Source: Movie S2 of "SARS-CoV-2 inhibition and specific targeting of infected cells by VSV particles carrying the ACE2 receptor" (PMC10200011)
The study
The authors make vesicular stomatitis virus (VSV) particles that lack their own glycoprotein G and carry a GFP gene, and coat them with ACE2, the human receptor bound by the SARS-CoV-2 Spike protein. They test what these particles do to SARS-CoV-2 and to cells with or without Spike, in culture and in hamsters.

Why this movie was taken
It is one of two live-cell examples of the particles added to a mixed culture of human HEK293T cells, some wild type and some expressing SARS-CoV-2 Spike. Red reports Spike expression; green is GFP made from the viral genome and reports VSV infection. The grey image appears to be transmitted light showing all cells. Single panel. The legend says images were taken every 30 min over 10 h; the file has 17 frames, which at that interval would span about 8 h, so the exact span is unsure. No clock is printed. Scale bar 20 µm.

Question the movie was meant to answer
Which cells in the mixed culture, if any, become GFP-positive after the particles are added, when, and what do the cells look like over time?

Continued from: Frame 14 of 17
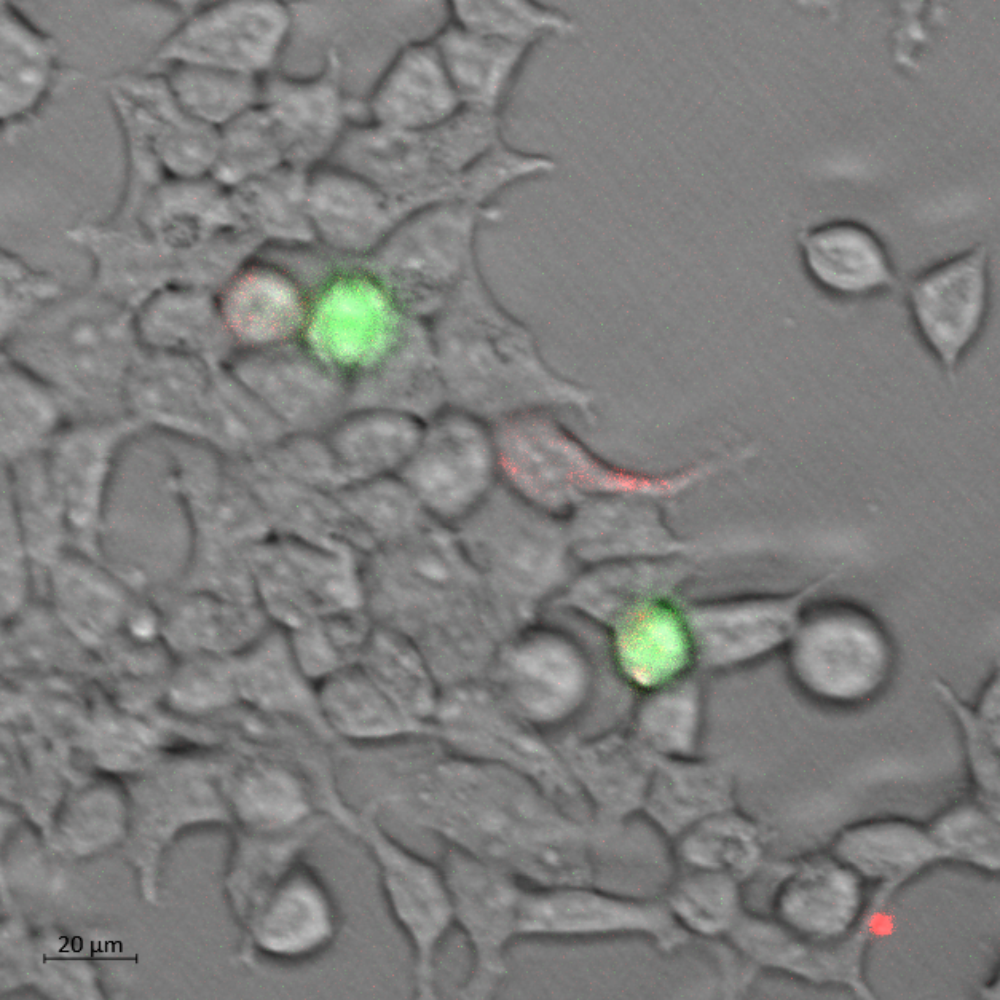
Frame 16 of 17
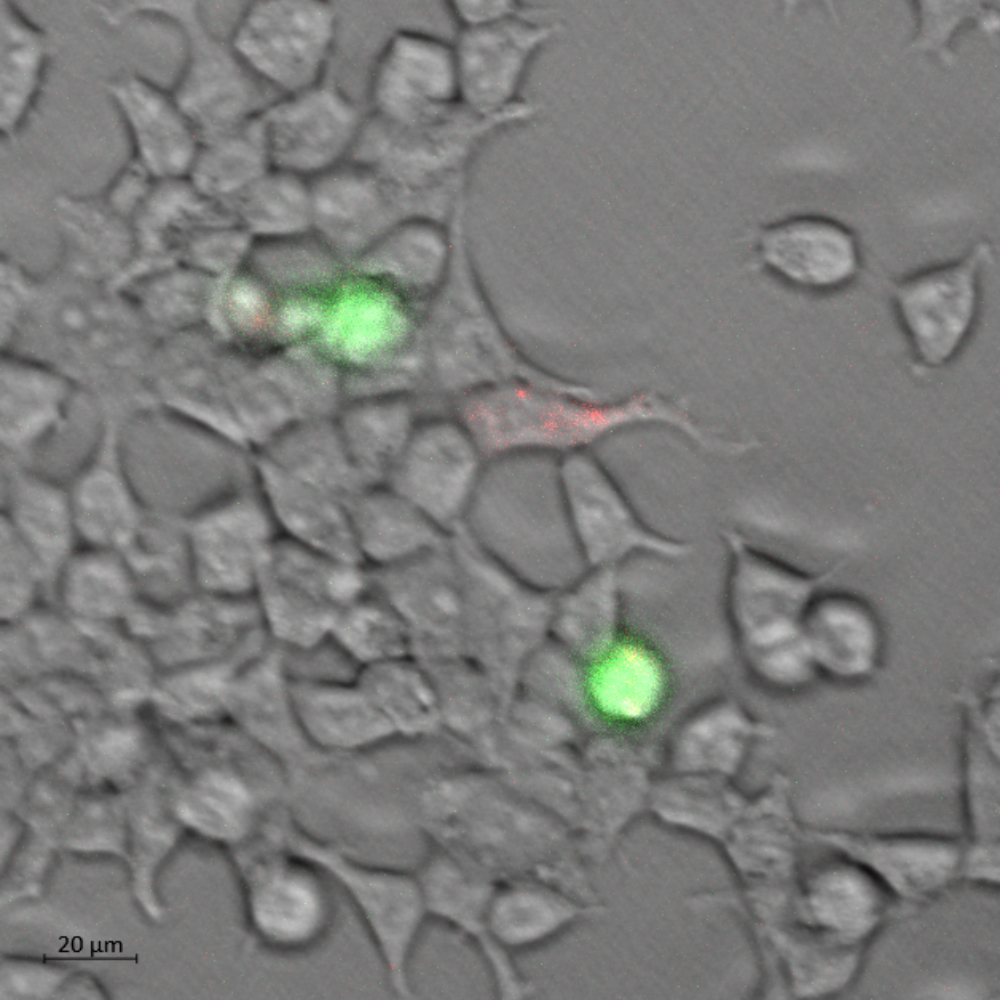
Viral gene expression keeps building in the second infected cell, which becomes uniformly GFP-bright while staying round, about 7.5 h in if images are 30 min apart. The first infected cell stays bright but its outline turns irregular, perhaps early cytopathic change, though the blurred signal could also mean it has left focus.

Its Spike-positive neighbour changes abruptly: the round cell is replaced by a smaller Spike-bearing body and a still smaller one beside the infected cell. The outer body keeps weak GFP that strengthens by the second frame and is too strong to be glow, since wild-type cells as close to the second bright cell stay almost dark. A third infection is therefore likely; glow or a fragment of the bright cell could still contribute to the inner body. Unequal sizes favour shrinkage and blebbing, but division remains possible.

Wild-type cells still divide: the round one beside the second infected cell becomes two cells that flatten, and one in the open probably splits too. Their rounding was therefore probably mitotic, and they remain GFP-negative. The Spike-positive spindle cell broadens again, with Spike in scattered patches, still without GFP.

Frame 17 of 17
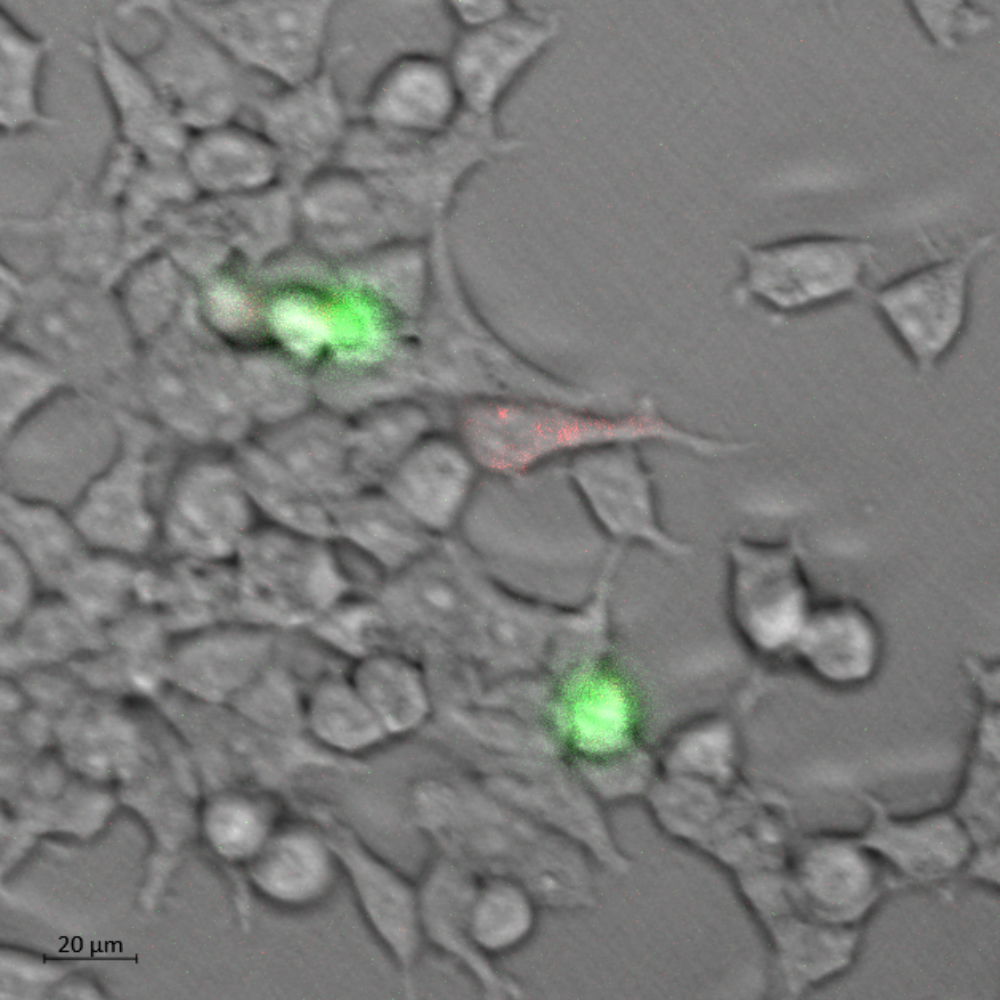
Viral gene expression stays confined to Spike-positive cells at the end, about 8 h in if images are 30 min apart. In the sheet, the outer Spike-bearing body stays weakly GFP-positive and slightly brighter, which supports a third infection in the first cell's neighbour. The inner small body enlarges and looks much brighter, but much of this is its own transmitted-light brightness; its GFP rises only modestly within the glow of the bright cell. It may be the other half of the neighbour or part of the first infected cell, breaking up or shifting, so its origin is unsettled.

The second infected cell shifts about 8 µm toward the sheet and its edge blurs, perhaps through weakened adhesion or a focus change; its retained GFP argues against gross lysis. The Spike-positive spindle cell narrows but remains attached and GFP-negative, so Spike did not guarantee detectable infection in this window.

Wild-type cells show no convincing GFP and keep spreading or rounding, consistent with Spike-dependent entry and little general toxicity. I see no clear syncytium.

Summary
ACE2 on the VSV particle should bind Spike on a cell and trigger membrane fusion, delivering a viral genome that the viral polymerase transcribes to make GFP. Assuming 30 min per frame, no cell showed clear GFP for about 3 h. Spike-positive and wild-type cells extended, contracted and moved, and a wild-type cell divided by about 2 h.

One Spike-positive cell in the sheet rounded at about 2 h, showed a trace of GFP at 3 h, faint GFP by 3.5 h and brightened strongly from 4.5 h. A separate Spike-positive cell, originally branched, compacted at 1.5 h, reopened, then rounded lastingly at 3 h; GFP was a trace at 5 h, faint at 5.5 h and bright by 6.5 h. Its delay fits an independent, later entry or a slower start of viral transcription. The first cell's Spike-positive neighbour rounded at about 3.5–4 h and gained weak GFP from about 6–6.5 h, probably a third infection.

Around 7–8 h, the neighbour was replaced by two smaller bodies and the first infected cell became irregular, perhaps early cytopathic change. The Spike-positive spindle cell stayed attached and GFP-negative. I saw no clear syncytium or gross lysis.

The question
Two of the four Spike-positive cells become brightly GFP-positive, at about 3.5 h (frame 8, clear by frame 10) and 5.5 h (frame 12, bright by frame 14). A third, the first cell's neighbour, is weakly positive from about frames 13–14, above the glow of the bright cell; direct infection is likely, but transfer from that cell is not excluded. The spindle cell stays negative. No wild-type cell shows convincing GFP, even beside infected cells. Infected cells round before GFP is obvious and do not spread again, whereas many wild-type cells remain spread or divide. The other example movie agrees: GFP appears only in Spike-positive cells, from about 3–4 h.

The movie answers which cells and when fairly clearly for this field, but only partly overall: few cells carry Spike, late fate is unseen, and without bare-particle or ACE2-blocking controls it cannot prove the entry route.

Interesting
1. The GFP-positive cells rounded about 1–2.5 h before GFP was visible. Early viral proteins, particularly matrix protein, which rounds cells when expressed alone (PMC4474437), may disturb the cytoskeleton before GFP accumulates, or ACE2 engaging Spike may itself trigger rounding. The order is fairly certain, the cause is not; one cell also compacted and reopened earlier, so contraction alone is not diagnostic. Compare UV-inactivated particles, matrix-mutant VSV and untreated Spike-expressing cells.

2. Spike signal faded from the first frames in every Spike-positive cell, together with the background and before any GFP; the GFP-negative spindle cell lost about two thirds by 3.5 h, and the other example faded too. Bleaching, loss of label and focus drift are therefore the likeliest main causes. Rounded cells dimmed further, yet the second infected cell regained patchy Spike as its GFP rose, so I have little confidence in viral shutoff as the cause. Z-stacks, surface-Spike staining and particle-free controls would separate these.

3. The spindle cell remained GFP-negative although its Spike signal began about as strong as that of the branched cell, so low total Spike is a poor explanation. It may have met no productive particle, carried little fusion-competent surface Spike, restricted replication, or been still in the lag. In a similar reversed system with HIV envelope, infection depends on surface envelope level (PMC12030895). Its lack of visible GFP is moderately certain. Longer imaging, particle titration and single-molecule RNA detection of viral genomes, matched to surface Spike, would distinguish these.

